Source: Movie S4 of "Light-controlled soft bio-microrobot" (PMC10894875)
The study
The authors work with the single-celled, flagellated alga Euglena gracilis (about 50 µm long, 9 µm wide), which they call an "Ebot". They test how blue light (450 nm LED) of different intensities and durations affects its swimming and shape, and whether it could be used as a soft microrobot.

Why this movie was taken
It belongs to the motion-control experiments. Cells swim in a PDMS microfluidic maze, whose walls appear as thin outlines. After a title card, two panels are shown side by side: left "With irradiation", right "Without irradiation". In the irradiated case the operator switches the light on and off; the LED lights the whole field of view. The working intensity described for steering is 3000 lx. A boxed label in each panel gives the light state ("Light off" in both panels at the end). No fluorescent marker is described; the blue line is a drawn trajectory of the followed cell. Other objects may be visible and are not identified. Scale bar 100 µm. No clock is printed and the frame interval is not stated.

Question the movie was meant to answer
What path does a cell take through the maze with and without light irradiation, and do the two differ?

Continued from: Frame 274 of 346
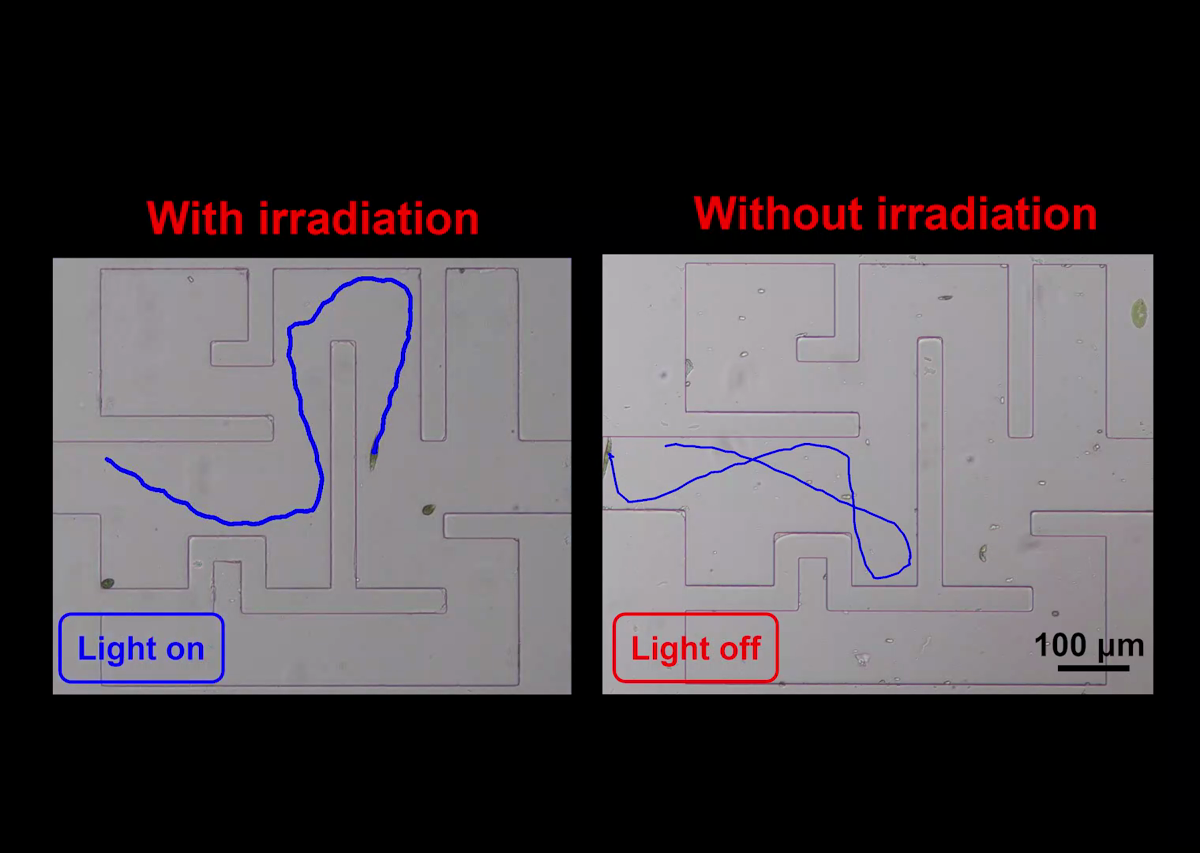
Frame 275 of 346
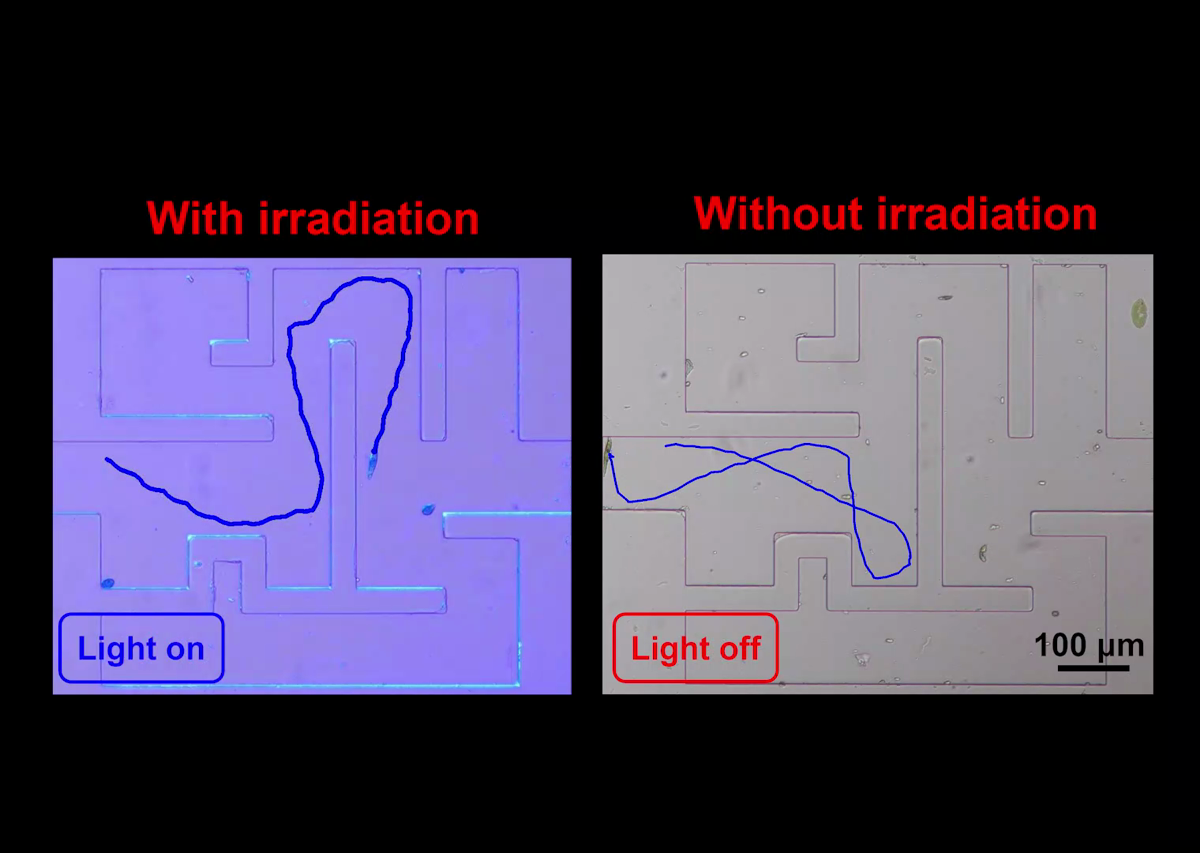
The fourth blue-light pulse reaches the irradiated *Euglena* only now, and its flagellum is still driving it forward. Its front end advances roughly 5-10 µm on the same heading, and the body stays slender, so there is no stall, turn or pellicle rounding yet. Photoactivated cyclase is probably only starting to raise cAMP. With open water ahead and the central barrier about 20-25 µm to one side, the next frames can test whether the stall repeats.

The light catches mainly certain faces of the PDMS walls, which suggests it arrives obliquely. My opening claim that it offers little directional cue may therefore be too strong: eyespot shading could make the response depend on heading and roll. The compact bodies change only in tint, with no shape change or movement.

The unirradiated cell stays front-first at the corridor's upper wall without visible progress, which a single step cannot attribute to pushing or rest.

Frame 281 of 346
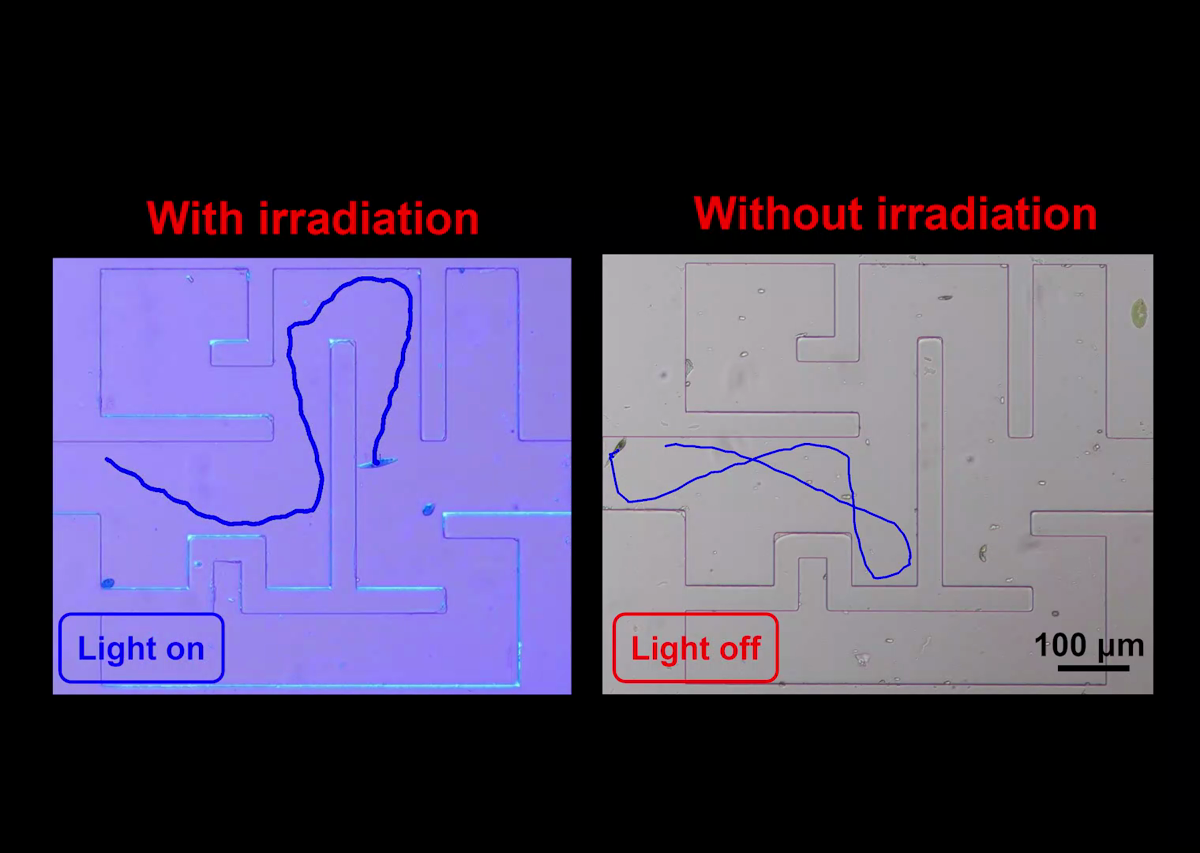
The irradiated *Euglena* now stalls and then turns sharply while the blue light is still on, the clearest match yet to a photoactivated response. Its body advances only about 15 µm, nearly all in the first half of the interval. It begins to rotate from the first frame, and the rotation speeds up, so that about 85° of a roughly 115° pivot comes in the last two frames. The front swings away from the central barrier toward the open right-hand passage, with no wall ahead, so flagellar contact is unlikely; only the rear ends close to the barrier. Probably rising cAMP has changed the flagellar beat from driving the cell forward to swinging its front sideways; in other work a step up to strong light switches the flagellum from a swimming to a turning beat (PMC11588070). It stays a slender spindle, so the flagellum rather than pellicle rounding seems to make the turn. Oblique light or roll phase may influence direction, but one turn cannot tell.

The unirradiated cell stays put until the last two frames, then pivots by some 30-40° and shifts about 15 µm along the upper wall. Its front half swells at the same time, so its pellicle is changing shape as it frees itself, with no light. This supports continued pushing over rest, and shows again that reorientation needs no light.

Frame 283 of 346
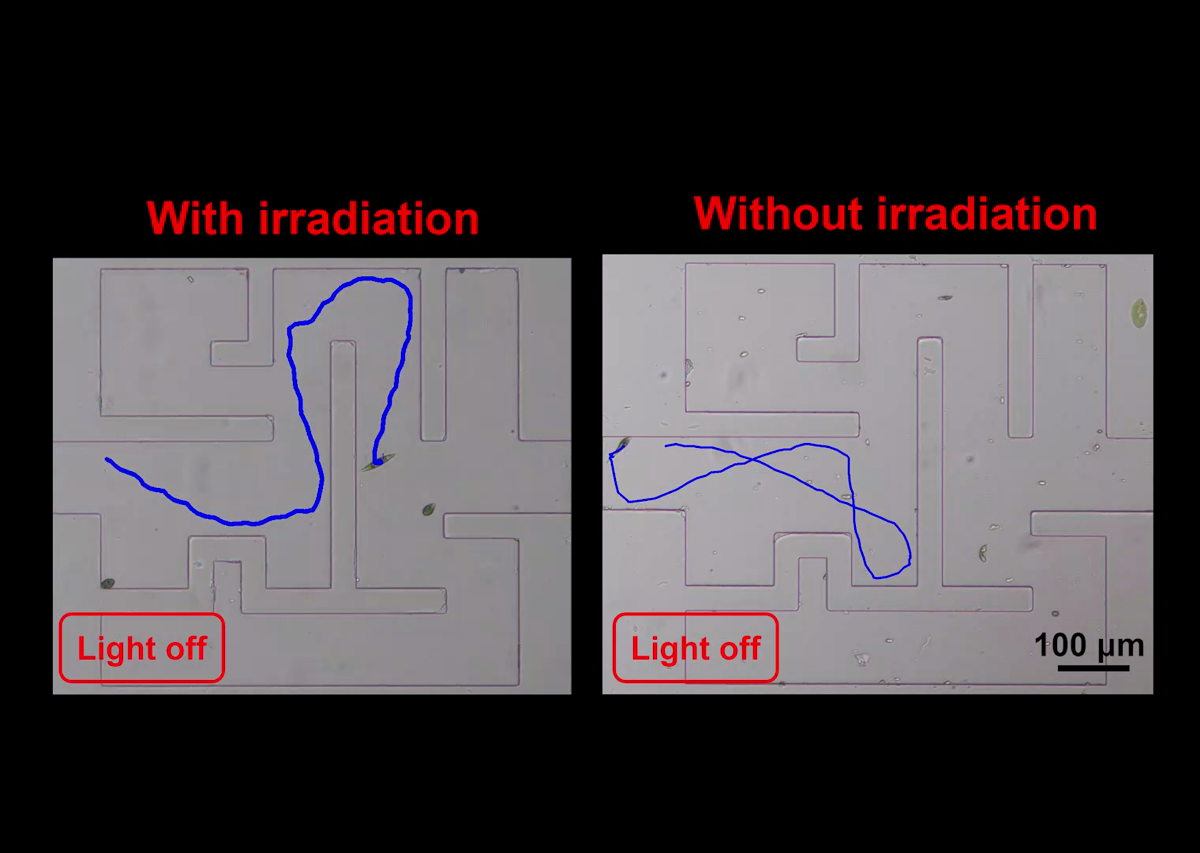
The irradiated *Euglena* is still reorienting rather than swimming, although the blue light is off by the latest frame. Its body rotates a further 13-15° in the same sense as the sharp pivot, so the front now points obliquely up toward the right-hand passage, while its centre shifts only about 3 µm. The pivot has slowed greatly from the previous two frames. Probably the flagellum is still swinging the front sideways under cAMP made during the pulse, with forward drive not yet restored. The light-off step could add its own turning response, but continuing in the same direction needs no second trigger. The cell stays slender, with its rear only a few µm from the central barrier, so some steric push there is possible. Whether it now swims off on this new heading is the real test of steering.

The unirradiated cell barely moves at the corridor's upper wall, so its recent pivot has not yet freed it. Its front half stays swollen behind the tip while the rear remains thin, so in this pair of cells the strong body deformation belongs to the one without light.

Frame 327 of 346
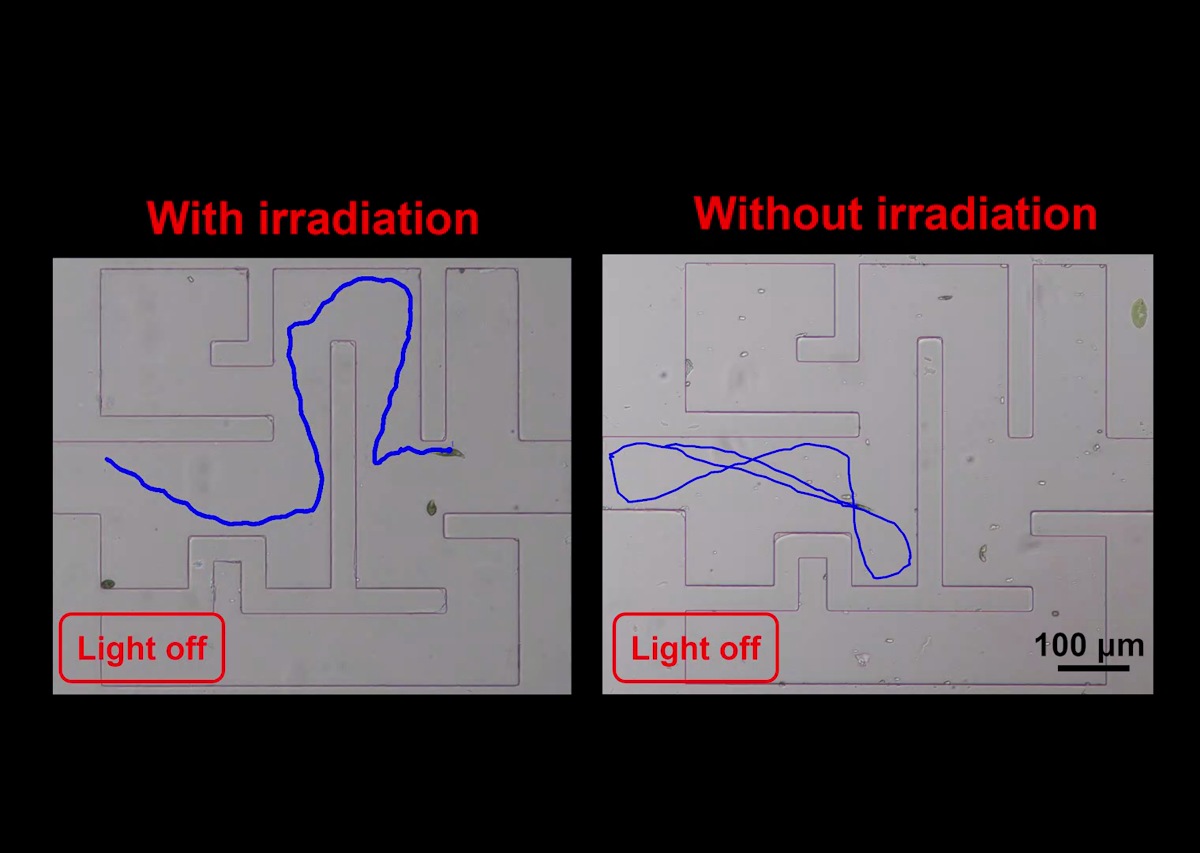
The irradiated *Euglena* regains its forward drive in the dark and swims off on a new heading, about 90° or more from its course before the fourth pulse, so the pulse ended in a real change of path. It stays almost in place for some 14 frames after light-off, the longest of the four pauses. Its front first swings steeper by about 25-30°, then falls back as swimming resumes. The cell then runs nearly level for about 100 µm beneath the hanging divider's tip, nearing 4-5 µm per frame by the end. Probably cAMP decays and the beat returns to cruising, but that swing back suggests the final heading was not fixed during the pulse; the nearby divider may also have aligned the slender body.

The unirradiated cell frees itself and, in the same frames, contracts from a spindle of about 55 µm to a plump drop of about 30 µm, probably by pellicle sliding. It slides along the corridor's upper wall, then swims about 350 µm at roughly 8 µm per frame, almost retracing its first route toward the central barrier, and is a slender spindle again by the end. It keeps its speed while contracted, so rounding up neither needs light nor stops the flagellum.

The compact body near the right-hand passage turns slowly in place by about 45°, without swimming off.

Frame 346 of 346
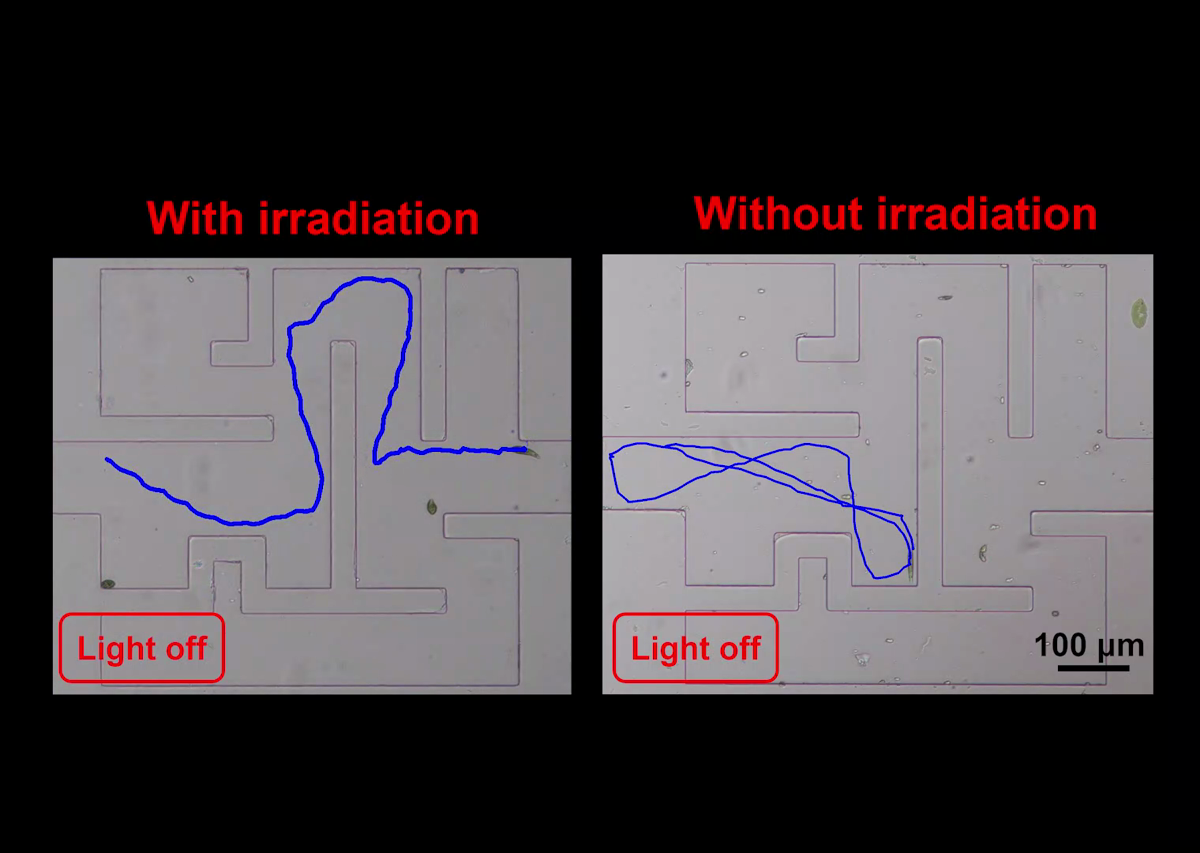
The irradiated *Euglena* now swims out of the maze in the dark, holding the heading it settled on after the fourth pulse. It covers about 105 µm in a nearly level line at 5-6 µm per frame, and its front passes into the right-hand exit corridor. Its slender body tips down, levels, tips up and returns about every 9-10 frames, roughly once per body length travelled, as expected for helical rolling with a restored cruising beat.

The unirradiated cell repeats its first encounter with the central barrier: it slows with its front almost at the wall, swings some 60-70° to lie alongside, and slides back toward the same corner. Wall alignment probably traps it again.

Overall, all four pulses coincided with slowing, most convincingly the second and fourth, away from obstacles ahead. Light probably acts as a stall-and-reorient trigger through cAMP, while walls and chance help set the heading. The routes clearly differ, but one cell each cannot prove light guided the exit.

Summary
*Euglena* swims by beating a front flagellum while its body rolls. In other work, blue light activates a cyclase beside the flagellar base, raising cAMP (PMC13024336) and switching the flagellum from a swimming to a turning beat (PMC11588070). Both cells start in the entrance corridor in the dark (frame 26). The irradiated cell receives four brief pulses, around frames 76-82, 146-154, 213-217 and 275-282, and slows during each. The second pulse stalls it in open water; it slips back about 10 µm in the dark before it turns. The third ends with a similar slip beside the divider. The fourth stalls it and swings its front about 115° while the light is on (frame 281). Forward swimming returns in the dark each time. The irradiated cell stays a spindle during every pulse, so the flagellum rather than pellicle rounding probably makes its turns. It passes over the central barrier and reaches the right-hand exit corridor by frame 346. The unirradiated cell stalls and turns at walls, returns to the entrance (frames 200-218), contracts to a plump drop and re-extends (frames 281-327), then swims back to the central barrier and the same corner.

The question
The paths clearly differ. The irradiated cell rounds the central barrier, descends beside the hanging divider and turns into the exit corridor (frames 128, 200, 274, 346). The unirradiated cell loops between the entrance corridor and central barrier without passing it, nearly retracing its first route. The movie therefore answers the path question clearly, but only partly shows that light caused the difference. Frames 146-200 and 275-327 are the best evidence, because stalls and turns follow pulses with no wall close ahead. The first and third pulses came near walls, and the control also stalls and turns without light. In the study's free-swimming movies, cells turn on the spot while strongly lit; here only the fourth pulse looks like that. One cell each, with different speeds and approach angles, cannot prove steering.

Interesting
1. The stall outlasts the light: roughly eight, twelve, six and fourteen frames without headway after pulses one to four (about two in five frames repeat the one before, so these are approximate). Other work describes brief freezing when strong blue light ends (PMC5325543), and argues that cAMP must be made and degraded within 0.5-1 s (PMC13024336), so a separate light-off response competes with slow cAMP breakdown. Confidence is moderate for the lag, low for its cause. Test with timed pulses of different length, a cAMP sensor and cyclase knockdown.

2. Turn direction is not constant: the turn goes left after the first pulse, right after the second and left during the fourth. Light may trigger reorientation while roll phase, oblique light or walls set direction. Confidence is low with so few turns. High-speed imaging of eyespot and flagellum, with pulses locked to roll phase in open water, would test this.

3. The strongest body deformation happens in the cell that gets no light. It swells and bows in the corner (around frames 118-128), then shortens from about 55 to 30 µm as it leaves the corridor wall, still swimming fast. Prolonged wall contact may trigger pellicle sliding. Confidence is high for the shape change, low for its trigger. Compare how often dark-swimming cells deform at walls and in open water.

